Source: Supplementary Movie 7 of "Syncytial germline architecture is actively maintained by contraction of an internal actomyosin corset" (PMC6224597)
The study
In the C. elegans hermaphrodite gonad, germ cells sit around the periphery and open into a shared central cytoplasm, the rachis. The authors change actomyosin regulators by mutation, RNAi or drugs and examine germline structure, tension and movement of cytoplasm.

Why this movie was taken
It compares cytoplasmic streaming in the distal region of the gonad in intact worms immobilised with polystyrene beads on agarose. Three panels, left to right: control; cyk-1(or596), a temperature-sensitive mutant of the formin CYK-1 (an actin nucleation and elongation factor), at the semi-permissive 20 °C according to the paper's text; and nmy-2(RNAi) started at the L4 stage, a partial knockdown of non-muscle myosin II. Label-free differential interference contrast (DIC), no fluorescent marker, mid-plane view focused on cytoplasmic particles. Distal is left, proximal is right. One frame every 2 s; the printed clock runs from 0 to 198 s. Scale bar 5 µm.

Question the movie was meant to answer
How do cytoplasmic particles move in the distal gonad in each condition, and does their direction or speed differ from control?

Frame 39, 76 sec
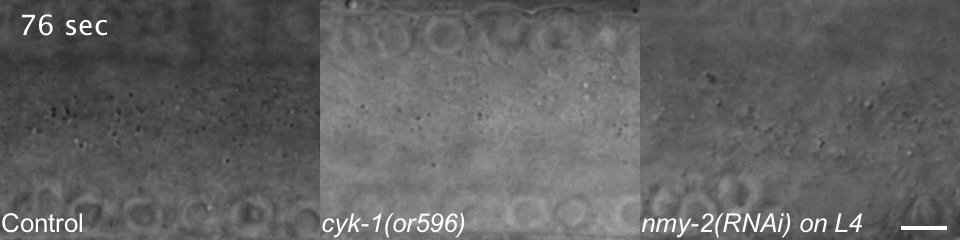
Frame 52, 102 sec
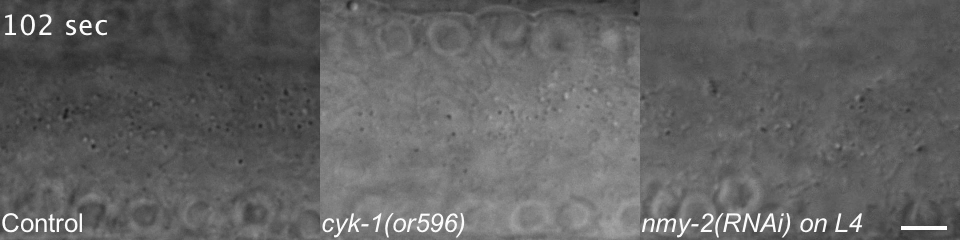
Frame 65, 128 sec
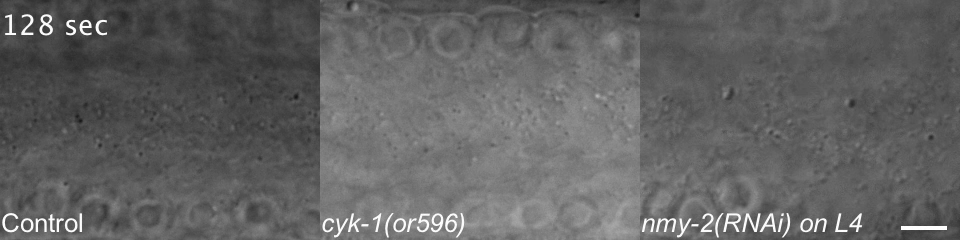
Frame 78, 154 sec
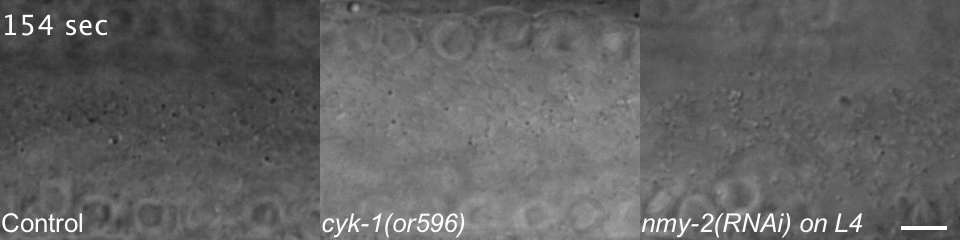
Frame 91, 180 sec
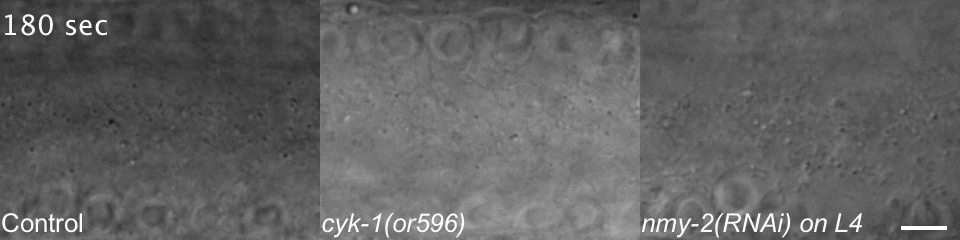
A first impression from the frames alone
Cytoplasm in one rachis converges: distal material advances while material ahead of it moves back. Seen: the marginal cluster makes net proximal progress. The dark granule farther proximally drifts about 3 µm distally between 76 and 180 s, although the nearby nuclei shift only about 0.5 µm. The gap between them closes from about 16 to 10 µm between 102 and 198 s. Known: incompressible cytoplasm cannot pile up in a tube, so it must leave the focal plane, enter germ cells or recirculate. Inference: with less myosin tension, the rachis may develop eddies, a local obstruction, or germ cells that take cytoplasm back through their bridges. The last case would reverse the usual nurse-cell role. The background predicts a change of speed or direction, not opposite directions within one rachis.

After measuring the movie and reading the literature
Two granules drift backwards in one weakened gonad
In one worm gonad with reduced myosin, two granules in the shared cytoplasm moved backwards for a while as material beside and behind them moved forward, but most of the cytoplasm around them was nearly still, so this is not shown to be a pile-up or an organised reverse flow.

What cannot be tested comes first: depth needs more than one plane, no second nmy-2(RNAi) L4 gonad is available, and a census of tracks came out against a broad region of reverse flow.

The pixels do hold up. In one gonad the dark proximal granule moves distally 3.2-3.5 µm between frames 39 and 87, at about -2 µm/min, while a cluster behind it moves proximally; their gap shrinks from 16.4 µm at frame 51 to 9.7 µm at frame 99. Lower nuclei drift only 0.3-0.6 µm. In the control and cyk-1 panels most particles stream proximally at about 2-3 µm/min.

"Cytoplasm converges" goes further than this. The retreat is temporary: the granule turns proximal again by 1.3 µm after frame 87, and it blurs and refocuses, so depth matters. During frames 75-91 a second granule moves distally about 4 µm while a particle about 1.5-2 µm below it moves proximally; a free-ended tracker recovered both paths. Opposite motion in neighbouring lanes suggests shear or recirculation and does not need pile-up or germ cells taking cytoplasm back. I saw no granule enter a cell, but measured no cell volumes.

The evidence is thin. In the upper-middle proximal region, 2 of 9 automatic tracks go distally, both matching the dark granule; 6 of 9 are nearly still and 1 goes proximally. In the lower lane 0 of 9 go distally and 3 of 9 proximally. Distal tracks overall are 2 of 53 in nmy-2, 2 of 154 in control and 1 of 118 in cyk-1. The surroundings may therefore be stalled while individual granules move. I keep unsteady local shear as the leading reading at about 0.4, with independent granule transport and motion in depth close behind. Cause by myosin loss is untested.

Movie 8 gives no repeat: nmy-2(RNAi) on L3 slows without a clear reverse zone, and the early reversal in double cyk-1 comes with movement of the gonad wall.

The paper reports averages only. Fig. 5a shows a proximal field for nmy-2 L4, and Fig. 5c positive means for every gonad; the supplement text and legends do not show local reversal. The nearest work I opened, on toca-2, already reports irregular distal flow with a normal mean. What is left is two backward-moving granules in one animal. Fast volumetric tracking in several nmy-2 L4 gonads would settle it.

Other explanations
1) Individual granules carried independently of the fluid (for example on microtubules). For: only two distal movers among mostly still neighbours; the second is fast, about 8 µm/min. Against: the slow steady drift of the first. About 0.25.
2) Motion in depth, tilt or rotation. For: granule defocus, tissue sinking 3-9 px in most boxes, up to about 14 px at lower right over the whole movie, inconsistent upper-wall shifts. Against: the retreat begins in focus and lower nuclei barely move in x. About 0.2.
3) Germ cells taking cytoplasm back. For: convergence needs a sink or an exit. Against: no granule seen entering a cell; no volumes measured. About 0.05.
4) Local obstruction or rachis bulge. For: the cluster stalls at frames 66-84 and the region is nearly still. Against: the lower lane still has proximal movers and the cluster resumes. About 0.05.
5) Rigid gonad movement alone. For: 0.3-0.6 µm of distal drift. Against: too small, and cannot give opposite directions. About 0.05.

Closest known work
Nearest opened: PMC13487542 (TOCA-2, passages). toca-2(null) gonads have normal mean streaming but more variable, spatially altered distal flow by DIC PIV. Same: irregular flow with unchanged mean when the corset is thought disturbed. Different: gene, and distal-going granules are not described in the passages read. Left as new: two distally moving granules in one nmy-2(RNAi) L4 gonad.
PMC6224597 (source, opened): same movie, averages only.
PMC8548275 (passages): incompressibility used to infer germ-cell-to-rachis current; proximal germ cells receive rachis cytoplasm. Steady state, wild type.
PMC10112912 (passages): only cites reduced streaming in mel-11(RNAi).
PMC11376560: abstract only. Wolke et al., cited by the source, not found and not read.

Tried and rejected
PIV: recovered a synthetic shift exactly (-1.30 µm/min) and uniform flow in control and cyk-1, but nmy-2 rachis correlations (about 0.2-0.7, mostly 0.3-0.4) are too low for a divergence map; a check had half-pixel edge artefacts. Counts of distal tracks do not separate the genotypes: by slope in frames 39-100, nmy-2 L4 2 of 17, control 3 of 40, cyk-1 0 of 37; by net displacement 2 of 53, 2 of 154, 1 of 118. The claim that the whole upper region runs backwards, made in my first draft from small averages, was narrowed after the census. Pair statistics had only 8 nmy-2 pairs, minimum -1.42, and did not capture the named pair; Movie 8 cyk-1;cyk-1 reached -4.7, so the closing rate is not unique. Upper-wall tracking was inconsistent, so tilt could not be removed. The Movie 8 reversal was rejected as a repeat because its wall moves.

